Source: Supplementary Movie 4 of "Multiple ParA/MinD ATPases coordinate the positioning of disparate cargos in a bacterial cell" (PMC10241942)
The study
The authors work with Halothiobacillus neapolitanus, a slow-growing, rod-shaped, sulfur-oxidizing bacterium (doubling time about 6 h) that encodes several ATPases of the ParA/MinD family. They delete these genes one at a time and use fluorescent tags to follow different cell components, including the chromosome, in living cells.

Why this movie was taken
It follows the chromosome marker in a strain lacking flhG (label ΔflhG), a ParA/MinD-family gene located among flagella genes. ParB, which binds the chromosome near the replication origin, is fused to mNeonGreen at its native locus (green), so a focus marks the origin region. There is no separate DNA stain. Phase contrast is shown in blue: cells appear dark on a blue background. Single panel; cells on an agarose pad at 30 °C with 5% CO2. The printed clock (hr:min) runs from 00:00 to 05:40; the methods give one frame per 2.5–5 min for time-lapses. The scale bar length is not stated for this movie.

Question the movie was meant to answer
How do the ParB foci behave, in number, position and brightness, as cells without flhG grow and divide?

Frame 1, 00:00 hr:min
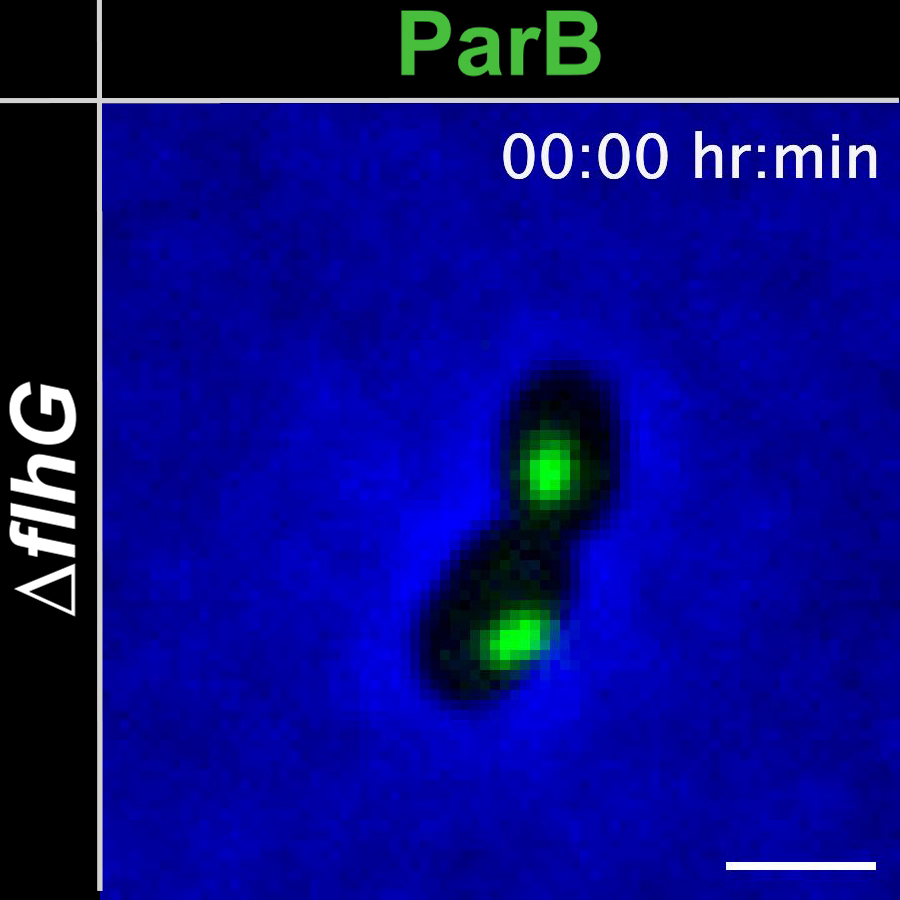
Each sister of this *H. neapolitanus* pair already holds one origin region, so at least one round of origin segregation came before this division. A deep constriction separates two short, angled cell bodies, and phase contrast alone cannot tell whether they still share cytoplasm. Each contains a single compact ParB-mNeonGreen focus with only faint signal elsewhere, so much of the visible ParB is clustered at the origin. One focus lies on the septal side of its cell's middle; the other lies toward the outer half of its cell and near the side wall. A focus could still hide two unresolved sister origins.

In other bacteria, ParB loads at parS sites near the origin and spreads into a dense cluster. ParA-ATP binds the nucleoid, ParB stimulates its ATPase, and the duplicated clusters move apart along the resulting ParA gradients. FlhG is a relative of ParA, but elsewhere it mainly controls flagellar number and placement, usually with FlhF.

The deletion therefore asks whether FlhG also contributes to chromosome segregation here. If it does, foci might fail to split, wander or be inherited unequally; if a separate ParA suffices, they should duplicate and separate in each cell. One frame cannot decide, and there is no wild-type panel for comparison.

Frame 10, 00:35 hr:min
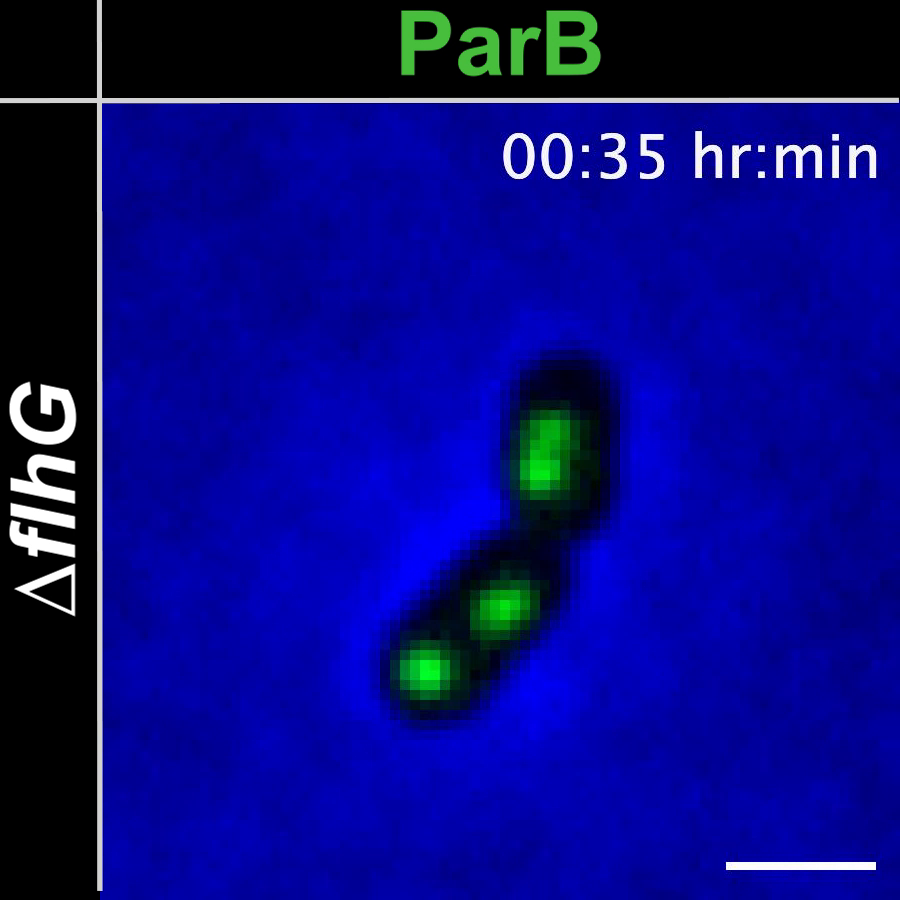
The origin region of one sister splits and separates without FlhG, so FlhG is not essential for this step. Its single ParB focus gains a faint shoulder by 00:15, resolves into two touching foci by 00:20, and by 00:35 the two lie about a cell width apart along the long axis. Most of the travel is by the outer focus, which approaches the outer pole while its partner stays near its starting place in the septal half.

This is too fast for growth alone: 35 min is about a tenth of a doubling time, and although the cell body lengthens by nearly a fifth, that is only about a third of the spacing gained. Active transport, probably by a separate ParA acting on the nucleoid, fits better. The origin may have replicated earlier, with its copies held together until now.

The other sister lags. Its focus alternates between compact and elongated, and is two-lobed at 00:35, suggesting two sister origins that have not yet separated lastingly. The two cells are therefore not synchronous.

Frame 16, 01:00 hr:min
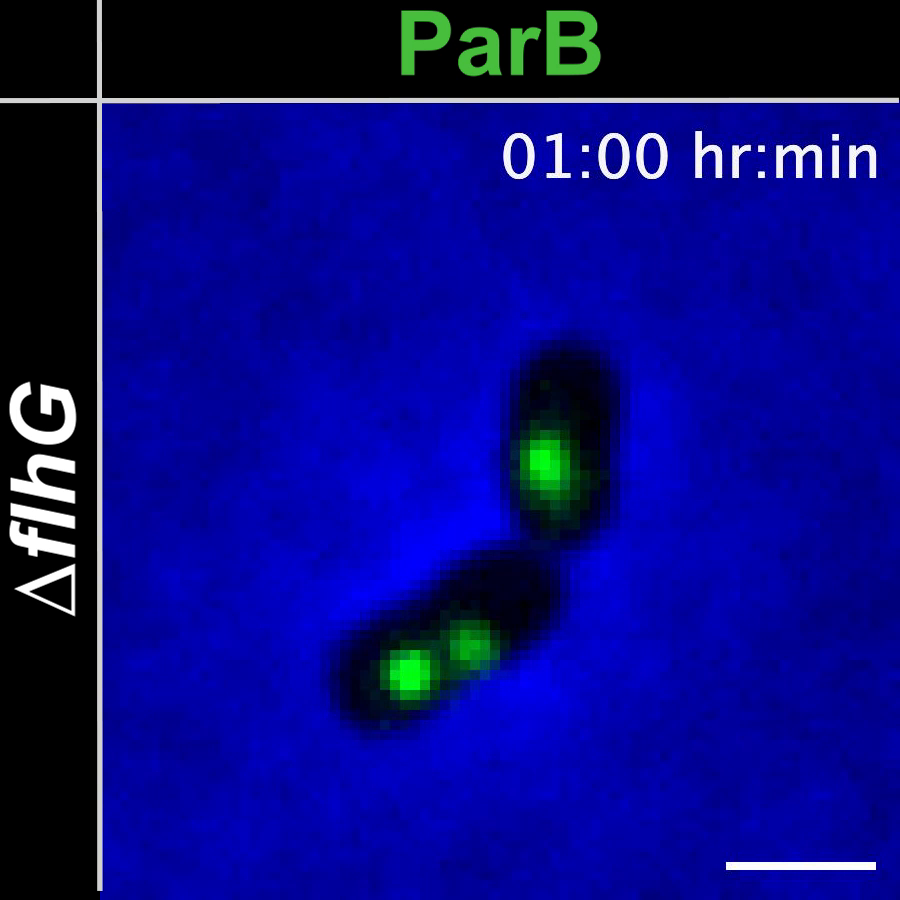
The lower sister's two origin regions stay resolved but are not locked in place. Their spacing widens slightly until 00:55, then falls to about half by 01:00. The inner origin moves away from the septal side, and the outer one now lies farther from its pole, leaving the septal end of the cell without a focus. The cell does not shorten appreciably, so shortening cannot explain the approach. Probably the forces from ParA bound to the nucleoid are still shifting; chromosome relaxation or a tilt of the cell could contribute. This tempers the earlier reading: separation began without FlhG, but stable positioning is not yet shown. A wild-type cell in a companion movie shows the same kind of early re-approach, its newly split foci even merging briefly, so this excursion need not reflect the loss of FlhG.

The upper sister still fails to hold two foci apart: its ParB cluster becomes compact, stretches into two lobes at 00:50, then re-condenses with a faint tail toward the septum. Unresolved sister origins remain possible.

The lower cell also swings about the junction as the constriction sharpens, which suggests that division is finishing.

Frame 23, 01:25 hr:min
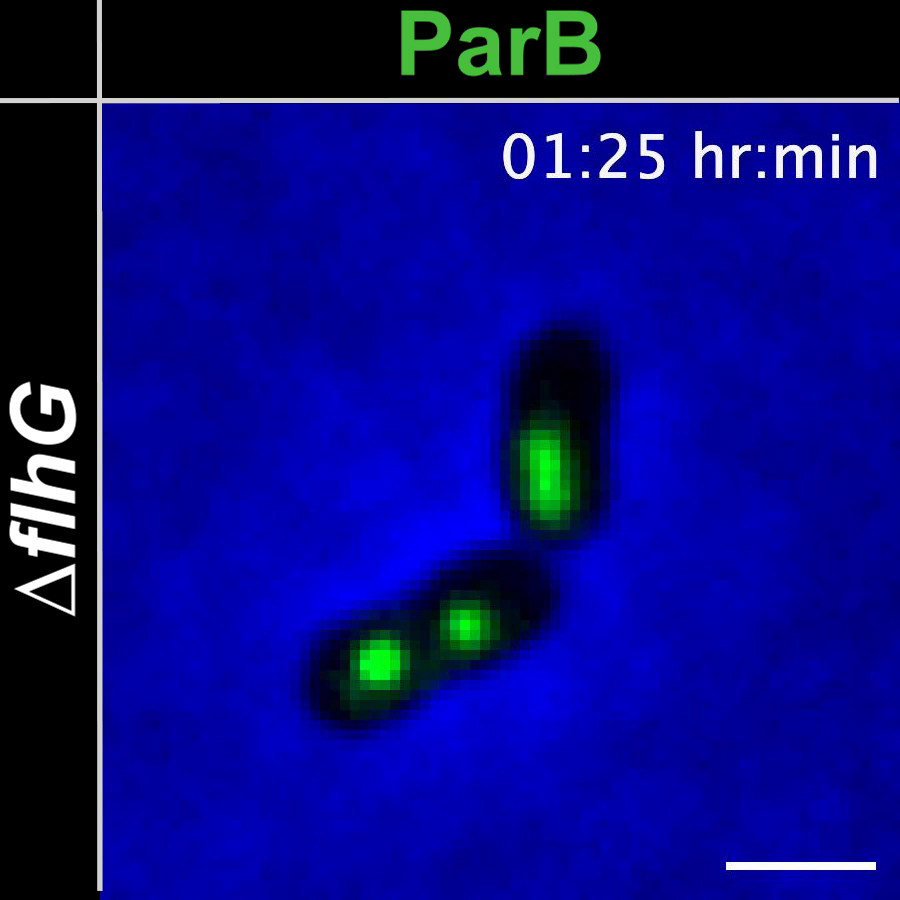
The lower sister's two origin regions move apart again after their approach, so their closeness at 01:00 was a brief excursion and not a failed segregation. By 01:05 the ParB foci have regained much of their spacing as the inner one returns toward the septal half. Through 01:25 the gap narrows and widens but never closes, with one focus in each half of the cell. Rebound within five minutes is far faster than growth and fits elastic chromosome motion plus renewed ParA pulling, though neither is visible here. The brighter focus switches between the pair, so this probably reflects focal depth or ParB exchange, not unequal origin inheritance.

The upper sister still has not split its cluster. It is compact at 01:05–01:10, then by 01:25 becomes a rod along the long axis, reaching toward the septal side. Two sister origins being pulled apart would look like this, but so would one cluster moving during the exposure, and earlier stretches collapsed. Its outer half remains without a focus.

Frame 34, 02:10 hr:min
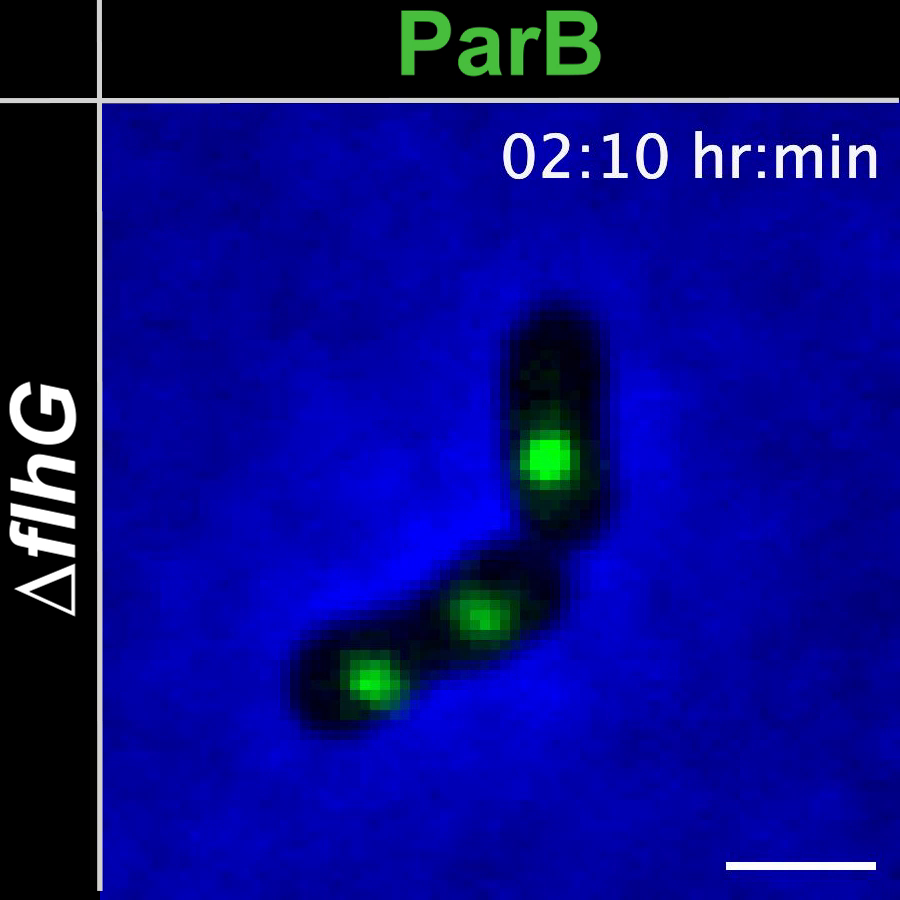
The upper sister still carries one mobile ParB cluster. Its rod at 01:25 collapses into a compact focus by 01:35, moves to about mid-cell by 01:40, drifts to the side wall, and is back in the septal half by 02:00. At 01:55 its ParB is dim and spread along much of the cell, while the lower cell's foci stay sharp, so field-wide defocus is ruled out. Fast cluster motion during exposure or brief loosening of ParB from the origin could cause this. The repeated elongation without splitting weakens my earlier inference of two sister origins. The cluster's greater brightness than either lower focus would fit a pair, but also one origin holding the cell's whole ParB pool.

The lower sister's two origins widen by 01:35 and then fluctuate around that spacing, settling near the quarter positions of the lengthening cell. Each future daughter would inherit one, so pair positioning probably works without FlhG. The shorter upper cell may simply be at an earlier cell-cycle stage.

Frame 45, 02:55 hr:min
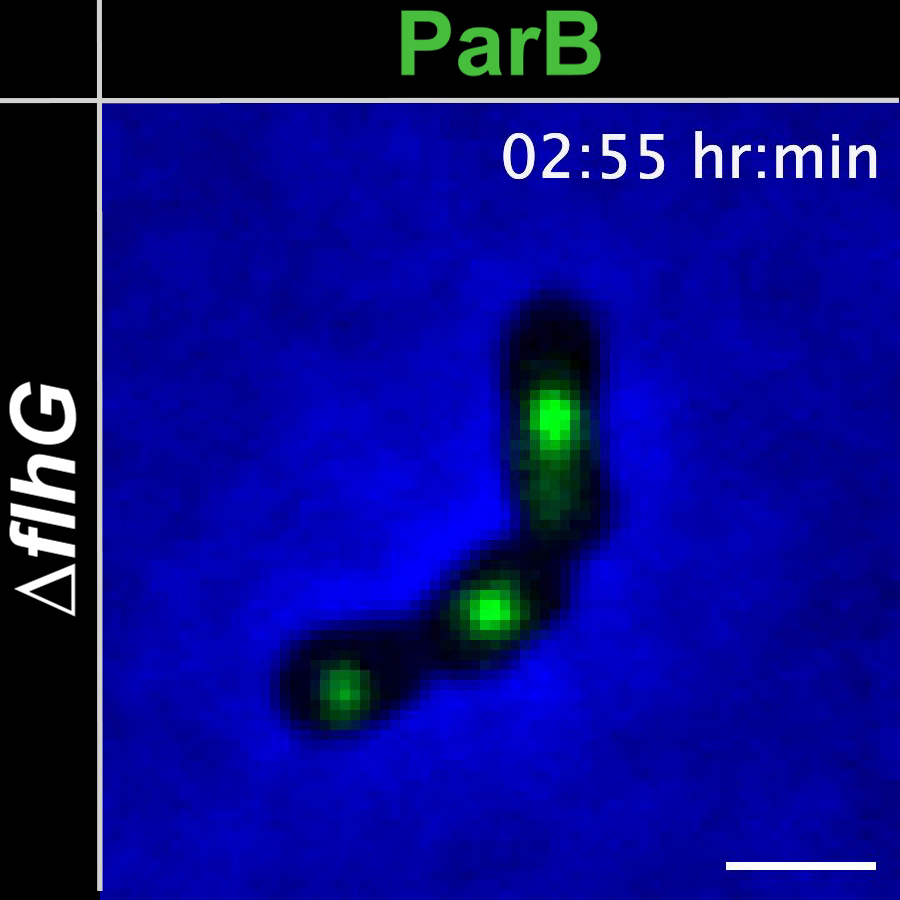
The upper sister's ParB cluster shuttles along the long axis without dividing, in swings that now carry it from the septal half to mid-cell or just beyond: near mid-cell at 02:20, septal at 02:25, at the outer side of the middle at 02:30–02:35, septal at 02:40, central and rod-shaped at 02:45, septal at 02:50 and central again at 02:55. Trips of about a quarter of the cell length within 5 min are directed-looking and much too fast for growth, though sampling may miss still faster movement. In other ParABS systems a lone partition complex follows the returning ParA zone from pole to pole [PMC6638844], which could explain this; in the ΔparA companion movie the single cluster stays near one pole. Hazy ParB extends toward the septal side at 02:55, where the cluster had just been, suggesting motion blur or ParB left on the nucleoid.

The lower sister's origins behave differently: their spacing holds until 02:45, then widens by roughly 30% by 02:55 as the outer one approaches its pole. In a model of such systems a second complex confines the first and hinders oscillation [PMC6638844], so the pair may steady each other. The outer cluster also loses about half its ParB signal from 02:35 onward while the inner one stays bright, so local focus or less loaded ParB is possible. A shallow waist between them is becoming clearer, possibly early constriction.

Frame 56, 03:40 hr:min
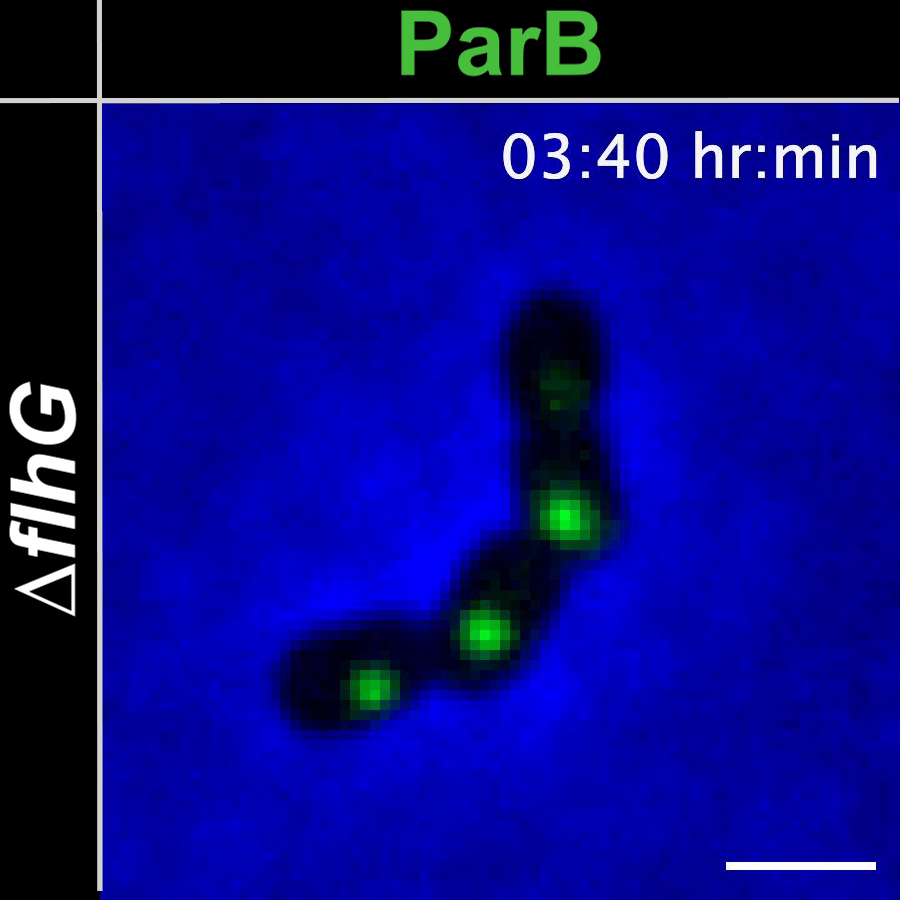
The upper cell's lone cluster keeps shuttling until 03:15 and then stops crossing the middle of the cell. It is septal at 03:00, at mid-cell at 03:05, septal at 03:10, and at 03:15 reaches the outer side of mid-cell with ParB trailing into the outer half. It returns septally at 03:20, stops short of the middle at 03:25, and moves ever closer to the old septum by 03:40, while a waist becomes clear at mid-cell. The narrowing waist may now block its path, or the ParA track in the outer half may be gone. From 03:25 a faint, separate ParB patch occupies the outer half. This could be a second, weakly loaded origin, or ParB left on nucleoid DNA without one; it is far too weak to call segregation.

The lower cell appears to be dividing with one origin region in each half, which supports faithful origin partition without FlhG. Its mid-cell waist has become a clearer constriction, and the two halves bend about it. ParB foci flank the constriction but are not fixed: their spacing holds roughly until 03:20, then shrinks by about a quarter by 03:40, mainly as the outer one moves toward the new division site, partly helped by the bending. It may be repositioning within its future daughter, though another brief excursion is possible.

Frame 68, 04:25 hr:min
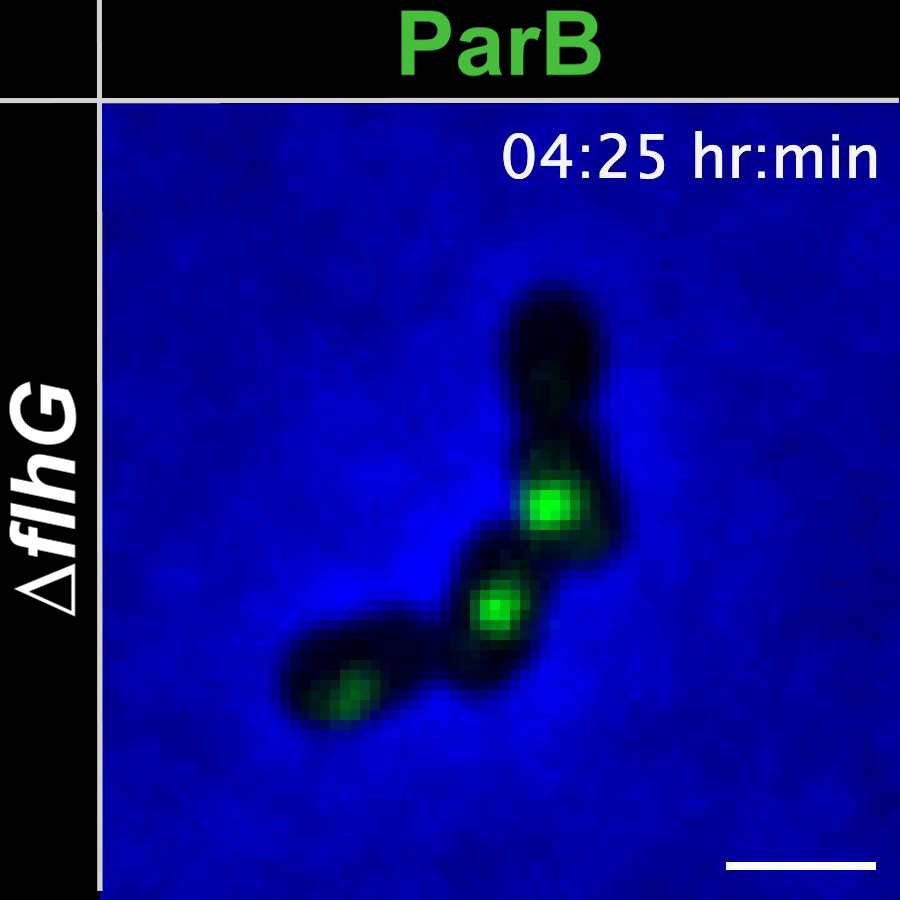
The lower cell's two origins settle near the middles of their separate halves, supporting the idea that each is being positioned within its own future daughter. Their spacing recovers by about a third, with some back-and-forth, as the inner focus moves away from the new constriction and the outer one moves poleward. The outer ParB cluster shifts to the side wall at 04:15 and becomes dim and diffuse by 04:20 while its sister stays sharp. Its summed signal falls far less than its peak, so the ParB is mostly spread, not lost; local focal depth, fast motion or looser ParB packing could explain this.

The upper cell is more worrying. Its outer ParB patch holds through 03:55 but drops to near background by 04:05, weakening the idea of a second origin there. Nucleoid-bound ParB may have left with DNA drawn out of the outer half: in the ΔparA companion movie, stained DNA empties from the origin-free half as the septum closes. Here DNA is unmarked, so this is a guess. The main cluster stretches at 03:45 and 04:10 but re-condenses each time, always on the septal side of the waist. If that waist is a division site, the outer half could be cut off without an origin, unless one lies unmarked there or the cluster crosses or splits first.

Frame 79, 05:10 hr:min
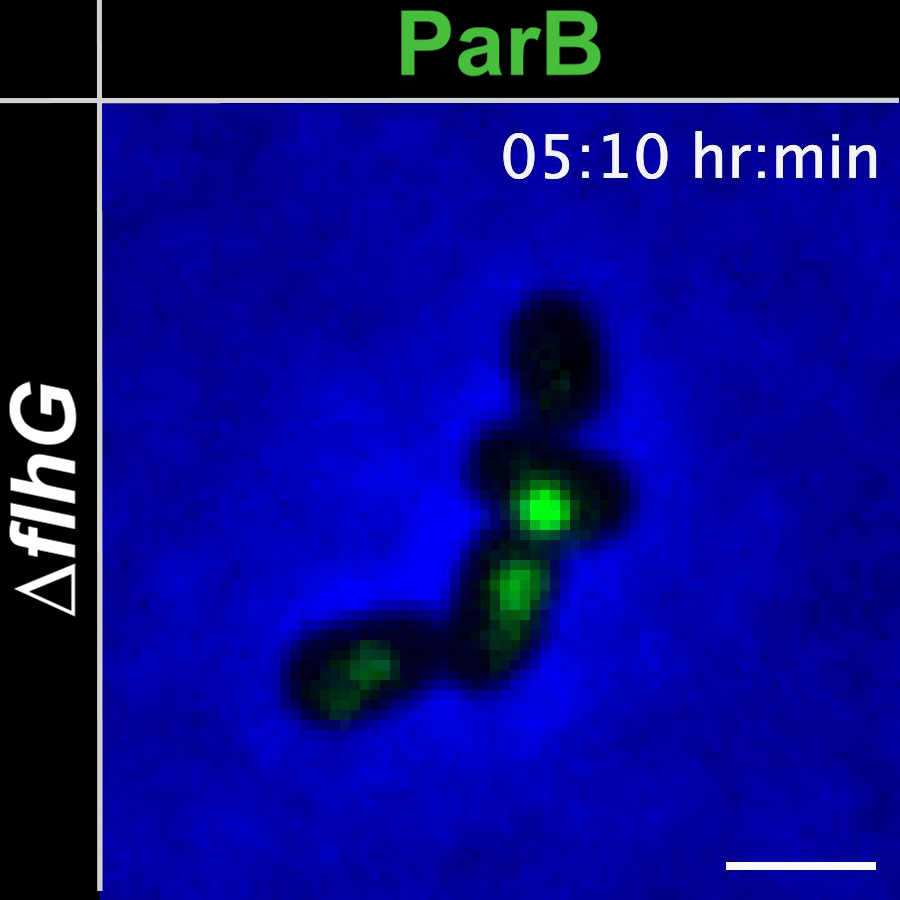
The upper cell divides with its whole visible ParB cluster on one side, so its two daughters inherit origins unequally. Between 04:35 and 04:40 the septal daughter swings sideways and a deep cleft opens at the former waist. A step this abrupt suggests release of stress at a nearly finished division site, although sealing of the cytoplasm cannot be seen. The outer daughter keeps only near-background ParB and probably lacks an origin; without a DNA stain, an unmarked origin or trapped DNA cannot be excluded. This makes two separable origins in the earlier cluster less likely and argues against my suggestion that this cell was simply at an earlier cell-cycle stage: it divided without resolving two foci.

The lower halves remain joined, each retaining ParB. The inner origin visits the constriction at 04:30–04:35, then returns; both clusters intermittently stretch, the outer staying dim and sometimes two-lobed. Motion or early re-splitting could explain this.

The upper cell's problem looks like one of origin number more than of transport: its cluster was moved vigorously along the cell before the waist formed, but no second focus was ever there to send to the outer half. Failure to replicate the origin would give this; replicated origins that never came apart would too. One such cell cannot establish the loss of FlhG as the cause.

